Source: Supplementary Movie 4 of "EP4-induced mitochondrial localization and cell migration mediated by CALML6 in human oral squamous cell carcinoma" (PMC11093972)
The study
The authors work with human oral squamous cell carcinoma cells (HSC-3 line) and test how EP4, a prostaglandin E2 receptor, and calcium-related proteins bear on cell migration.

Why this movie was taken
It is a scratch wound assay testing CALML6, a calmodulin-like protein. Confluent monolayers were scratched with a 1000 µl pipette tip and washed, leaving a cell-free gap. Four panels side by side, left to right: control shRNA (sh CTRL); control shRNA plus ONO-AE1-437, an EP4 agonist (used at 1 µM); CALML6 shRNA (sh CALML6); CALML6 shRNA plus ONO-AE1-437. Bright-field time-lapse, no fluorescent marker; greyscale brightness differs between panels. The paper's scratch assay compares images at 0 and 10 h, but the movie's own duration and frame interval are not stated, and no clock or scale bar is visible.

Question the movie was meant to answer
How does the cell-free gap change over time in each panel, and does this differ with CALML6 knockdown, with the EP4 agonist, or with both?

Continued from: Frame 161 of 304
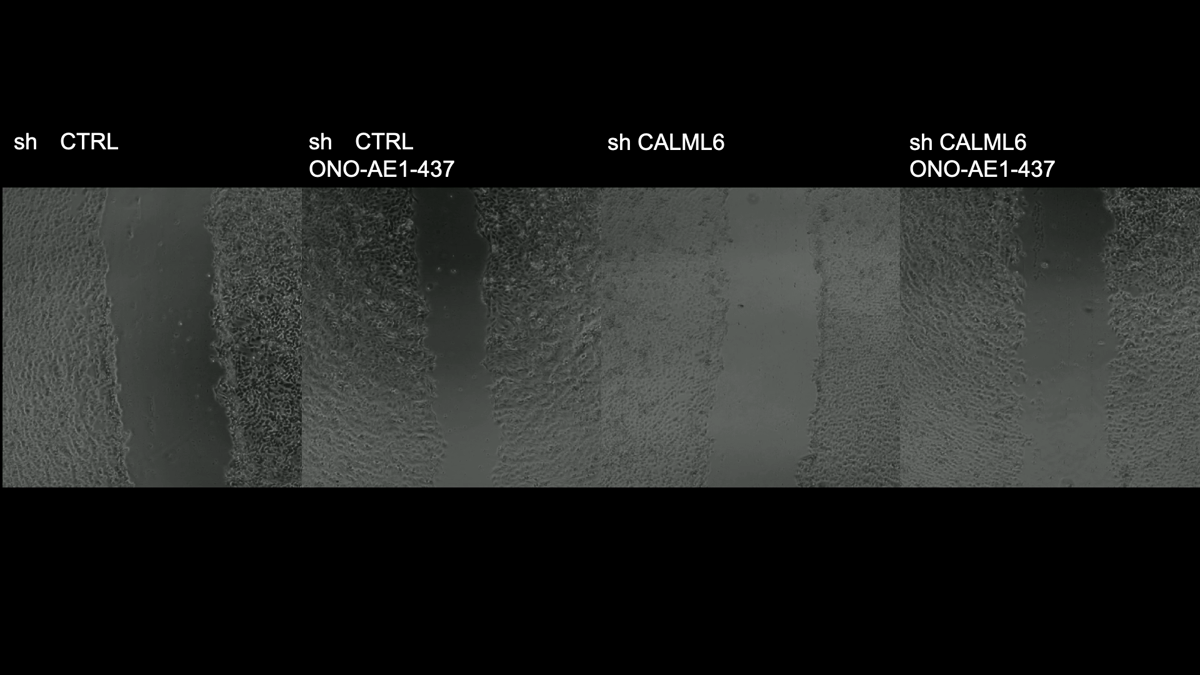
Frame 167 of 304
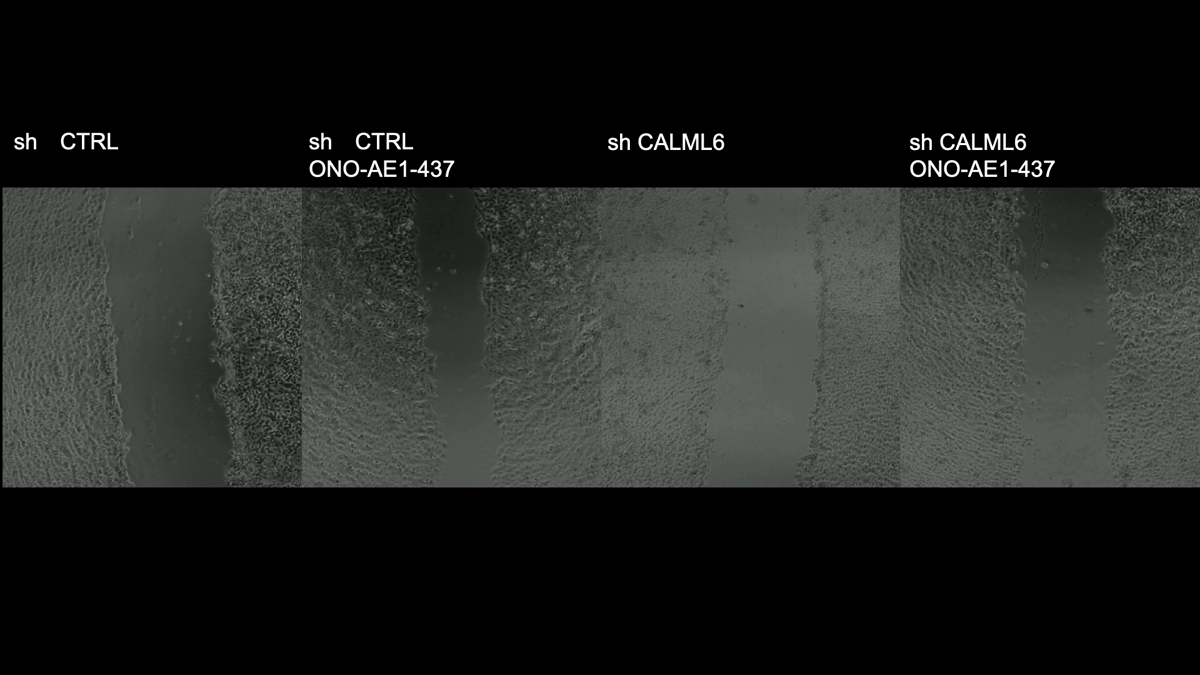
None of the four sheets visibly advanced over this interval. In untreated control cells, the scalloped border keeps the same bays and bulges, a small body at its edge stays attached at the same point, and the cells behind it hold their individual outlines. The EP4-stimulated control cells keep the notch in their right-hand front, and their followers keep the fine network they had just formed. Both CALML6-knockdown sheets also hold their borders, with or without agonist.

Living border cells would be expected to keep ruffling even without net progress, so this stillness again points to a held image rather than a pause in migration. The ranking of the four conditions therefore stands as it was: EP4-stimulated control cells lead, while the knockdown cells' response to agonist remains uncertain. The persistence of the notch here says nothing about how long neighbouring border groups actually stay out of step.

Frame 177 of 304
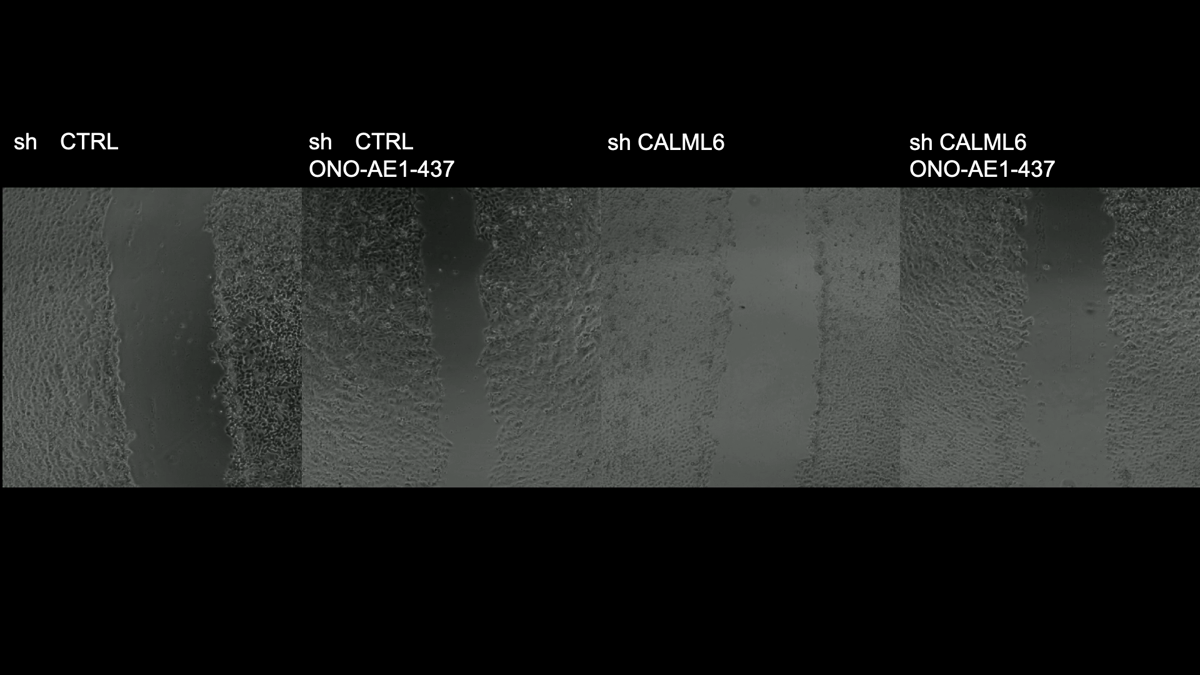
The EP4-stimulated control cells still close their wound fastest. Both fronts advance and narrow the gap by about 14%, more where a pointed border group in the right-hand front faces an advancing bulge opposite. Behind that point, follower cells line up in rows toward the tip, so this group is probably a multicellular finger, with edge cells protruding and junctions passing tension back to followers. No single leader cell or force is visible.

The notch higher up has sharpened: its cells barely move while groups on both sides advance around it. A bright, rounded cell or body sits at its base, perhaps a dividing, dying or poorly attached cell holding back local spreading. The notch persists through real movement, which weakens my suggestion that neighbouring groups simply alternate.

Knockdown cells gain about 6% of their gap, with or without agonist, and untreated controls about 4%. With agonist the knockdown advance is shared by both borders; without it, mainly the left moves. This step therefore favours a reduced EP4 response after CALML6 knockdown, without showing that it is lost.

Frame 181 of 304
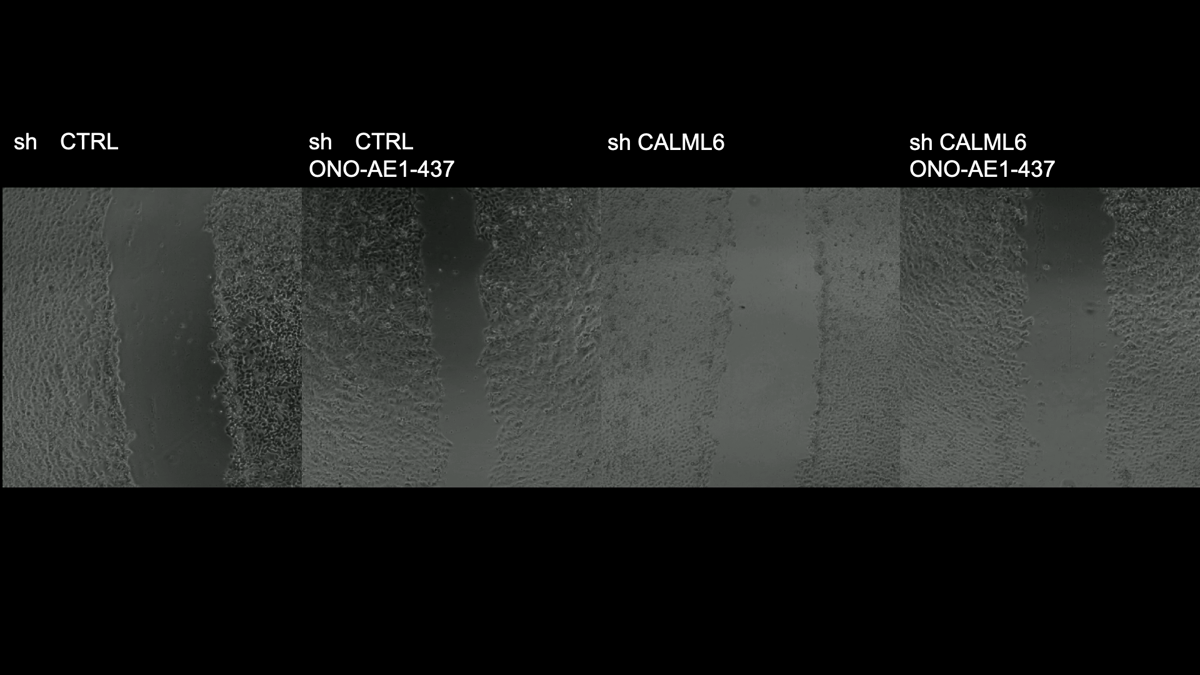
None of the four sheets visibly advanced in this interval, and even single border cells keep their outlines, so this is most likely another held image rather than a pause in migration. The ranking of the conditions is therefore unchanged.

The still view does show how the agonist-treated CALML6-knockdown cells are organised along their left front. Border cells project as small, separate tips, one of them hooked, while many followers behind line up in oblique rows running toward the gap. The cells remain joined to the sheet, so losing some CALML6 has not visibly prevented them from orienting toward free space or staying together. If their EP4 response is reduced, the weaker step is probably how fast edge cells protrude and turn over adhesions rather than how the sheet aligns. That remains a guess, because neither protrusion dynamics nor adhesions are resolved here.

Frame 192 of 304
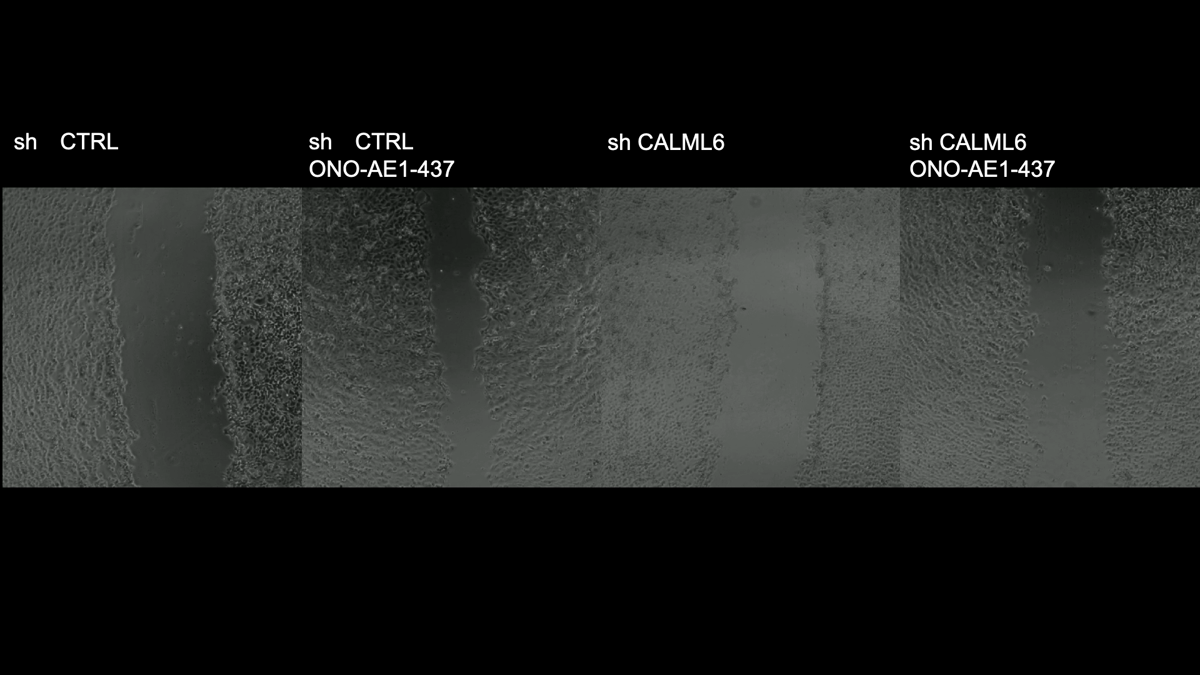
The EP4-stimulated control cells keep the lead, their two fronts together narrowing the gap by roughly 15%. Agonist-treated CALML6-knockdown cells gain about 7% and knockdown cells without agonist about 4–5%, while untreated control cells barely advance. This step again favours an EP4 response that is weakened, though not clearly abolished, by CALML6 loss.

In the agonist-treated knockdown sheet, the hooked tip in the left front moves forward and fills out into a blunt, multicellular lobe, probably as neighbours join its first protruding cells. Across the gap, a bay deepens where border cells lag or pull back, so local protrusion does not become an even advance. Behind the left front the oblique rows persist with much the same strength, which supports my suggestion that followers stay aligned toward the gap while the edge moves slowly.

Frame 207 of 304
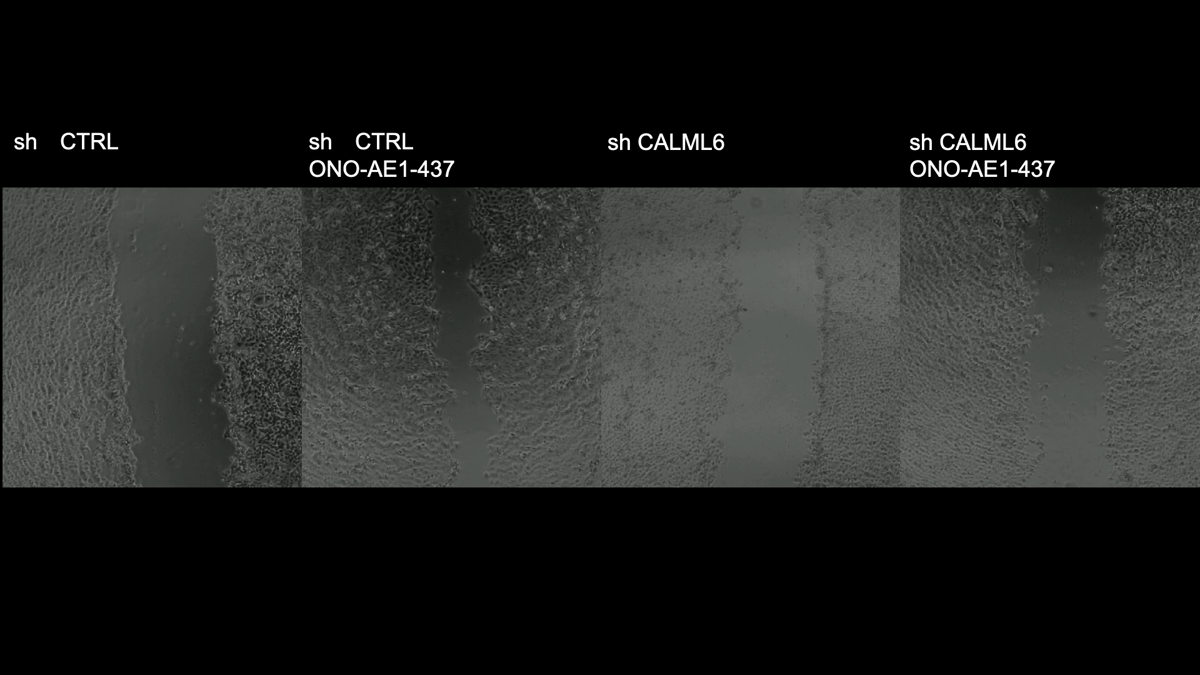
The EP4-stimulated control cells still close fastest, but their right-hand front is becoming less even. Two multicellular bulges push further into the gap, and the opposite front also advances, narrowing the channel by roughly a fifth. Between the bulges, some border cells lose ground and a bay deepens: a bright, rounded cell at its base barely moves, and the edge from there to the upper bulge becomes a smooth, oblique line. That taut shape could reflect an actomyosin cable linking border cells, or adhesions releasing while neighbours pull forward, but neither is visible. Cells in the older, upper notch now move forward, so that hold-back was not permanent.

CALML6-knockdown cells with agonist narrow their gap by about 8%, slightly ahead of knockdown cells without it at about 5%, and untreated controls gain only 2–3%. The agonist's benefit is again much smaller after knockdown than in control cells, which favours a weakened EP4 response, within one late jump between held images.

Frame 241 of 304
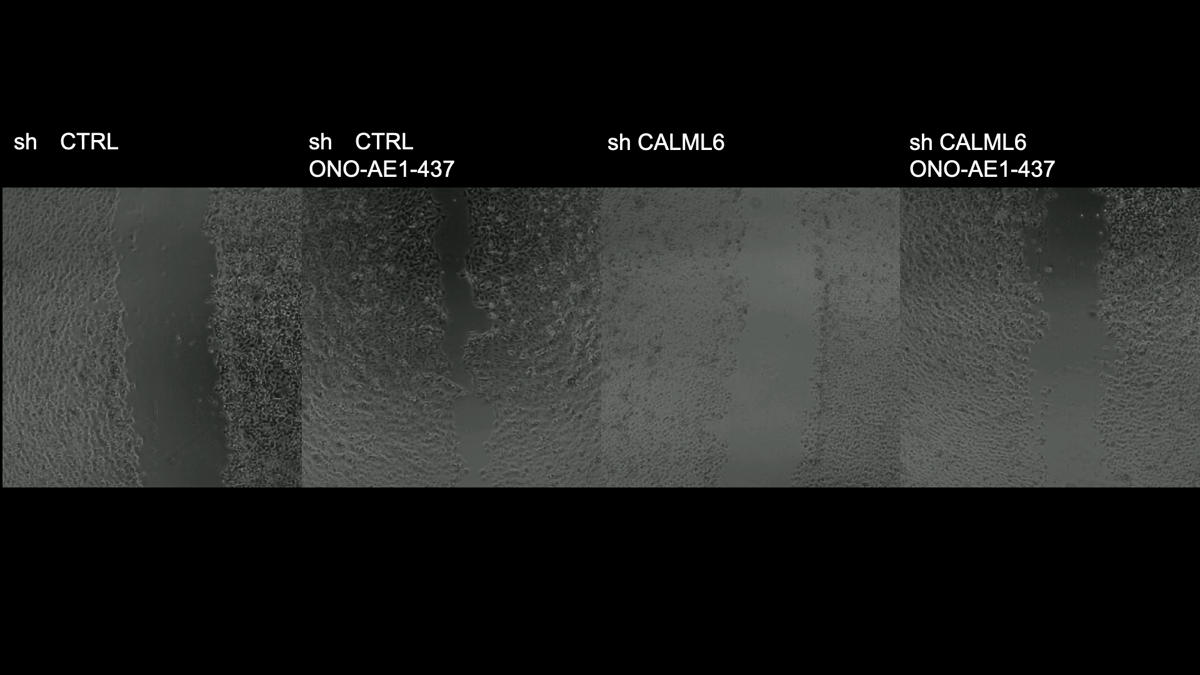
The EP4-stimulated control cells keep the lead, narrowing their gap by more than a quarter over two time steps, and their wound is now a narrow channel. The upper right-hand notch has partly filled in. Lower down, a pointed finger of cells from the left-hand front reaches almost to the opposing right-hand lobe, leaving at most a cell-thin gap, so contact is imminent or just starting. The deeper bay between bulges persists, so neighbouring border groups still advance unequally.

Agonist-treated CALML6-knockdown cells advance from both borders and narrow their gap by roughly 16%, moderately ahead of knockdown cells without agonist at about 11%. Those unstimulated cells are clearly moving, and their right-hand border now advances as well: low-contrast cells spread past the row of dark bodies that marked the earlier edge. The agonist still adds something after knockdown, but less than in controls, perhaps through residual CALML6 or cAMP signalling.

Untreated control cells gain least, about 6%, yet their sheet is active: small bulges along the right-hand front change shape, and a dark, lens-shaped feature behind it shrinks in the first step. That may be a small opening or raised patch in the monolayer being resealed, though focus could contribute.

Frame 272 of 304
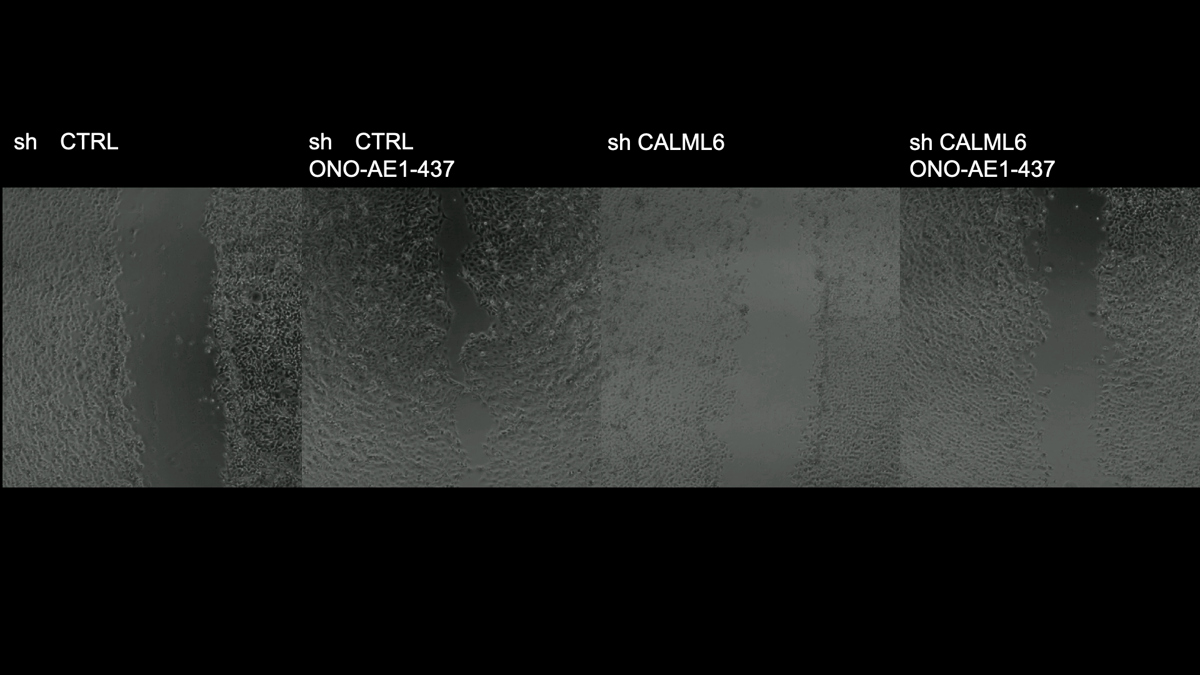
The EP4-stimulated control cells are passing from simple advance to contact between opposite fronts. The pointed finger of cells from the left-hand front has joined the right-hand border below the lower lobe in a bridge several cells across, separating the narrow upper channel from a lower pocket. Near the bottom of the field a second, very thin contact seems to form, which would enclose that pocket, though a small gap could remain unresolved there. In other epithelial sheets, such contact lets cells build new junctions and stop protruding at that point, but neither is resolved here. The upper channel also narrows as cells at the left border move in, while the bay above the lobe persists with a more angular outline, so closure is proceeding by local joining rather than evenly.

Agonist-treated knockdown cells narrow their gap by a little under a tenth, knockdown cells without agonist by about 6%, and untreated controls by about 3%, again consistent with a weakened EP4 response. In untreated controls the lens-shaped feature fades further, fitting resealing, but a separate round dark spot sharpens nearby; it could be an unfocused body above the sheet, so resealing remains a guess. All these changes belong to one step, followed by a held image.

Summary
HSC-3 carcinoma cells bordering a scratch migrate into free substrate as joined sheets, probably by edge-cell protrusion with followers attached through junctions. EP4 activation speeds this. The movie shows 15 images: the first is held through frame 54, then the cells jump about every 15 frames until frame 252. Frame numbers order events and allow relative comparison between panels, but give no absolute speeds. By frame 146, EP4-stimulated control cells had closed a little over 40% of their gap, stimulated CALML6-knockdown cells about a third, knockdown cells alone about a quarter and untreated controls a fifth. From frame 161, the leading sheet's right-hand front developed multicellular bulges and lagging bays. By frame 272 a finger from its left front had bridged to the opposite side, leaving a narrow channel above and a pocket below, with a probable second contact near the bottom of the field. Protrusions, junctions, calcium and cAMP are not resolved. Division was not identified; in oral carcinoma lines EP4 agonists reportedly do not alter proliferation within 10 to 24 h (PMC12859506).

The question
The movie answers it partly. From frame 1 to 272, the gap narrows by about 37% in control, 80–85% in control with agonist, 48% in CALML6 knockdown and 61% in knockdown with agonist, each from its own starting width. Frames 1, 146 and 272 show the ranking best. EP4 activation accelerates closure strongly in control cells but adds only a modest amount after knockdown. Part of the percentage difference reflects the stimulated control's narrower starting gap: in distance moved, agonist adds roughly half as much in knockdown as in control cells. Knockdown alone does not slow closure here; that sheet closes slightly more than control. Companion movies of unstimulated controls close about 40–50%, so a difference of this size lies within variation between fields. Residual CALML6 or a parallel route such as cAMP could explain the remaining response. With one field per condition, no clock and no knockdown measure visible, neither reproducibility nor true rate can be judged.

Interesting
First, the four left borders advance by fairly similar distances, but the right borders of the unstimulated sheets move less than half as far as their left borders, whereas stimulated sheets advance about equally from both (frames 1 and 272). This is after removing a common drift of about a tenth of the gap, which otherwise exaggerates left-border gains and hides right-border gains. In a companion movie an unstimulated control advances more from its right border, so the asymmetry is not a fixed property. EP4 might mobilise otherwise slow borders, or density or scratch damage may differ. Confidence is low to moderate; test with replicate scratches and density-matched borders.

Second, stimulated control cells form fingers around lagging bays: an upper notch (from frame 161) that later partly fills, and a lower bay (from about frame 207) that persists to the end. Each at times has a bright, rounded cell at its base. Local actomyosin tension or a poorly attached cell could hold them back. The shapes are clear, the cause uncertain; image F-actin, myosin and viability, and ablate the bay edge.

Third, followers behind the fronts form oblique rows. In stimulated controls these strengthen and then partly break up (frames 86–101); in stimulated knockdown cells they persist (frames 181–192), so slower closure there does not come with visible loss of alignment. Transmission of pull is possible, but focus could contribute. Confidence is low; track labelled nuclei and measure traction, with and without junction disruption.

